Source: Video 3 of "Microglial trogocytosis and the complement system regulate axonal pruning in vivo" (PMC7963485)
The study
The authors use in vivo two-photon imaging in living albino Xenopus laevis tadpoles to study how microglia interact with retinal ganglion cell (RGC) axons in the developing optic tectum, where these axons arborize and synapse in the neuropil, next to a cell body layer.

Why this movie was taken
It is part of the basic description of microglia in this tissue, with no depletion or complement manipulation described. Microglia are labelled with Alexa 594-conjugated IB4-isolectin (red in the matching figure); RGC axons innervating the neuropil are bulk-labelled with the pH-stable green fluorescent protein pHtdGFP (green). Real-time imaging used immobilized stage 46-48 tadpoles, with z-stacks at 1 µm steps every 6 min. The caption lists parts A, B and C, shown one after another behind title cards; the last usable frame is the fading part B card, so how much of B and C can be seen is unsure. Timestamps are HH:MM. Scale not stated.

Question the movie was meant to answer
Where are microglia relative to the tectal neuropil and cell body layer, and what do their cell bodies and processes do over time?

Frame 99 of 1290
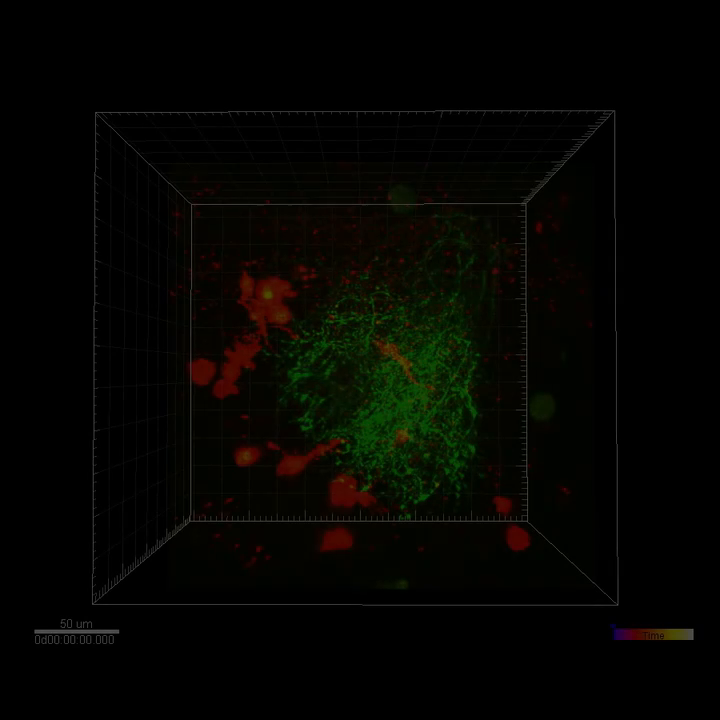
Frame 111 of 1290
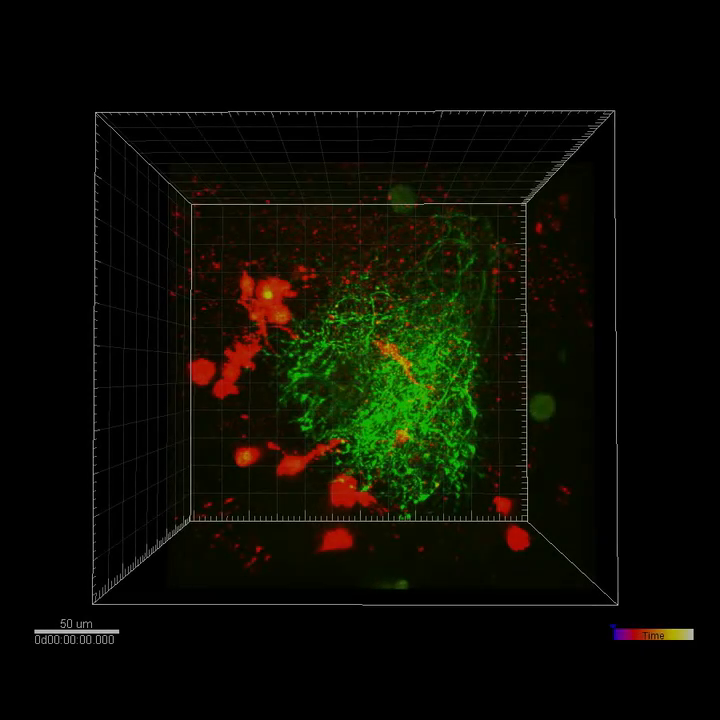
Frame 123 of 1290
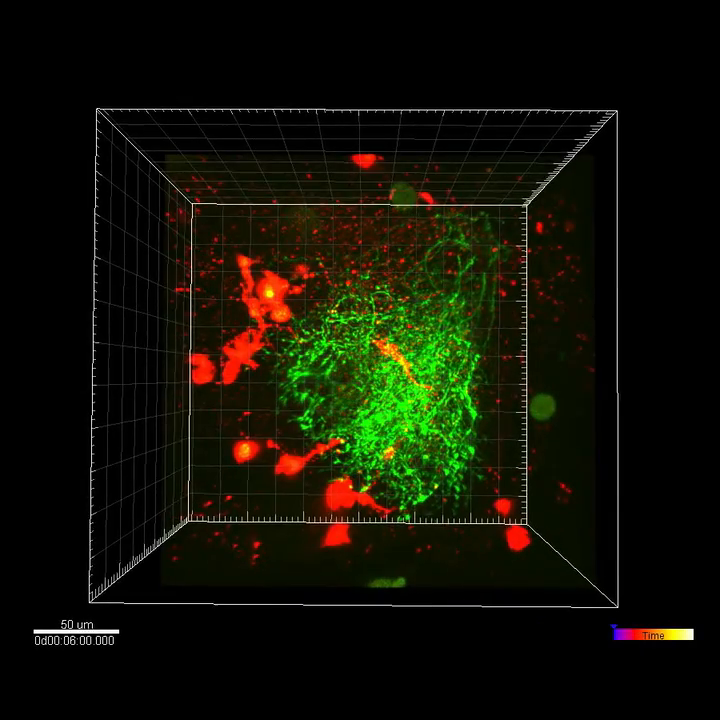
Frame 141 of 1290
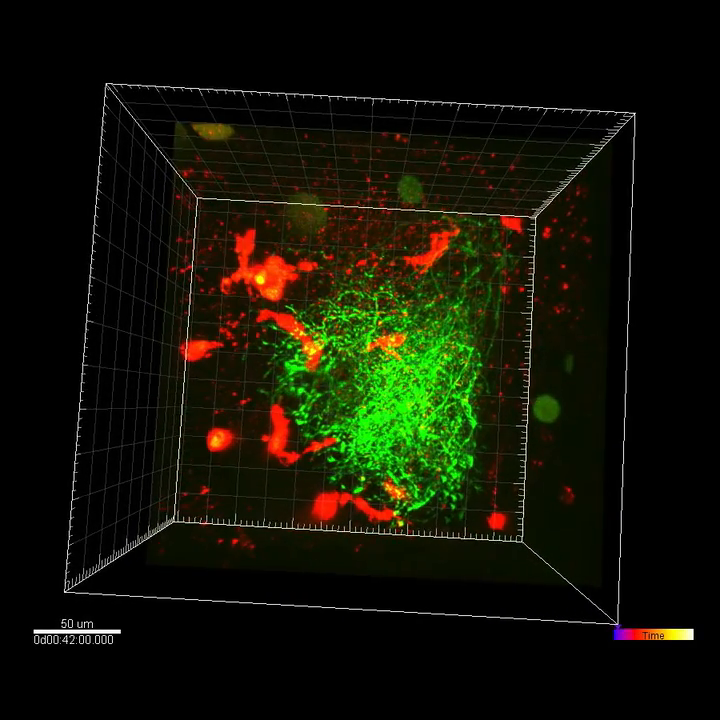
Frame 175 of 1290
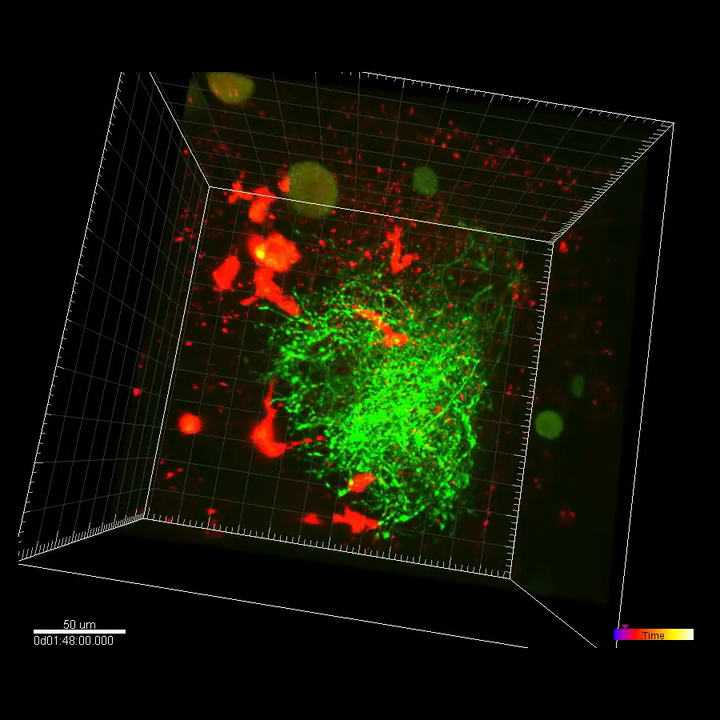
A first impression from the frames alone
Microglia repeatedly occupy one inward path through the neuropil outline, and a later cell re-uses it after it empties. Seen: a slender IB4 profile lies along nearly the same inward line among the RGC branches at frames 99-123, 175-192, 257-293 and 310-354. The line is empty by about frames 399-449. At frames 458-499 a rod that emerges beside the host lies along it again and points a thin tip at the densest axons. The rest of the upper arbor area is visited far less. Inference: microglia may follow a fixed substrate such as a radial glial fibre, a vessel, an axon fascicle or the edge of a sparsely labelled pocket, or may return to one local signal. Chance re-use by a few nearby cells, or one cell leaving and returning, is also possible, and depth is not resolved.

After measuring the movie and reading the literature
One microglial cell seems to retrace its route
In one tadpole, what is probably a single brain immune cell spent about nine hours among the visual nerve endings, backed out for almost two hours, and went back in along nearly the same line, seen once.

Microglia in the tadpole tectum wander between the cell body layer and the neuropil, where retinal axons branch. The first reader saw slender microglia lying repeatedly along one inward line and thought a later cell re-used it.

What I keep is narrow: one re-entry, in one recording of one tadpole. The tests that would settle identity, depth and cause (single-cell label, 3D stacks, labelled radial glia or vessels) cannot be run here.

The overlap is real in the image plane. Registration on the axons left shifts of at most 2 px, and Video 1A proved to be the same recording in a fixed view (agreement 0.51 against at most 0.23 when shifted in time). There the late rod lies on early-used ground: mean early occupancy 0.211, against 0.05 or less for most rotations. But a 10-degree turn to one side gives 0.15, and that corridor was used even more often than the late rod's own (75% against 58% of frames). It is a wedge, not a thin path.

The early 'visits' are one stay: an object is in the zone at every sampled time from 00:00 to 09:00, often lying across the line. It then slides out (main frames 394-400). A body parks at the border. Its process points inward at 54-56 degrees in 5 of 5 frames to 09:48, is not detected on the line in 5 of 5 frames at 10:00-10:30, and returns at 52-56 degrees in 4 of 4 frames before the body follows it in.

So this is probably the same cell returning (about 75%). Tracking supports the parked body and its return (6-min overlaps 0.41-0.93). The weak step is the exit: overlap is only 0.17 at main frames 397-400 and none to 0.27 in Video 1A, where cells touch. At one threshold the backward chain also breaks.

Why the direction repeats is untested. No axon bundle or gap follows the line. Chance is a strong rival, because the cell waited beside its old entrance, and a process too dim to see may have persisted. In the lower arbor, microglia showed no comparable re-use (46% against 40% of area).

The source paper already reports microglia moving in and out of the neuropil and roaming in it; its Fig 2 supplement and plasmid table do not concern this event. A review I opened names radial glia and vessels as possible scaffolds (PMC8732885). What is left as new is a single probable retracing, not found in my title-and-abstract searches. It is a modest new example of known surveillance.

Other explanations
(1) A different cell re-uses the route: about 0.25. For: cells touch at 09:12-09:18 and the exit link is weak. Against: a body is trackable at the border from 09:12 until re-entry at most thresholds, with a process on the line before and after the gap.

(2) A fixed guide (radial glia, vessel, fascicle): about 0.25, compatible with the same cell. For: direction repeats within 4 deg after the process had vanished. Against: nothing visible. RGC signal is 79 on the line and 63-93 around it; axon coherence is 0.04-0.10 with no match to the 46 deg line; the resident often lay across the line; the lower arbor shows no re-use. Glia and vessels are unlabelled.

(3) Gap in RGC labelling: about 0.1; no trough on the line.

(4) Chance, helped by a cell waiting beside its old entrance: about 0.4. One re-entry allows no significance test. The border body constrains which directions lead inward, and the -10 deg corridor was used even more.

(5) A process too thin or dim to see persisted through the gap: not excluded.

(6) View or registration artefact: excluded in the image plane.

(7) Different depths: not excluded. Video 1A seems to cover a thinner layer (sharp host spot missing, both rods sharp), which is inference.

(8) Signal from the host cell: not testable.

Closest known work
PMC7963485 (opened, source; nearest): same recording; already reports microglia entering, leaving and roaming the neuropil. Left as new: one probable same-cell return along its former line.
PMC8732885 (opened, passages; review of embryonic microglia): radial glial fibres and vessels suggested as migration scaffolds, and bidirectional migration. No single cell retracing a path into neuropil in the passages read.
PMC5548361 (opened, passages): Xenopus tectum has radial processes, pial vessels and isolectin-positive microglia, so a substrate is plausible; microglial routes are not studied in the passages read.
PMC8651297 (abstract only): hyaloid vessels as a colonisation route in zebrafish eye; not a return.
PMC6402705 (abstract only): microglia leave and re-enter the cord after injury; different setting.

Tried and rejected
View rotation as the cause: rejected in the image plane. Axon bundle or unlabelled groove along the line: no support. Re-use as a general feature of the arbor: not seen in the lower arbor. One shared tissue axis: only loose alignment (path 55 deg, R 0.65; lower region 27 deg, R 0.57; left region 56 deg, R 0.36). Forward overlap tracking lost the resident at 06:24; the zone analysis found it at the border and back on the line at 06:30. First backward link failed on a bright spot; that spot brightens little by little from 00:00 on and stays during the gap (about 25 to 50), so it is not evidence of a track. Forward tracking from frame 275 followed a side fragment at 281-285. No 3D reconstruction or randomized-track simulation was done, only rotated and shifted corridors.

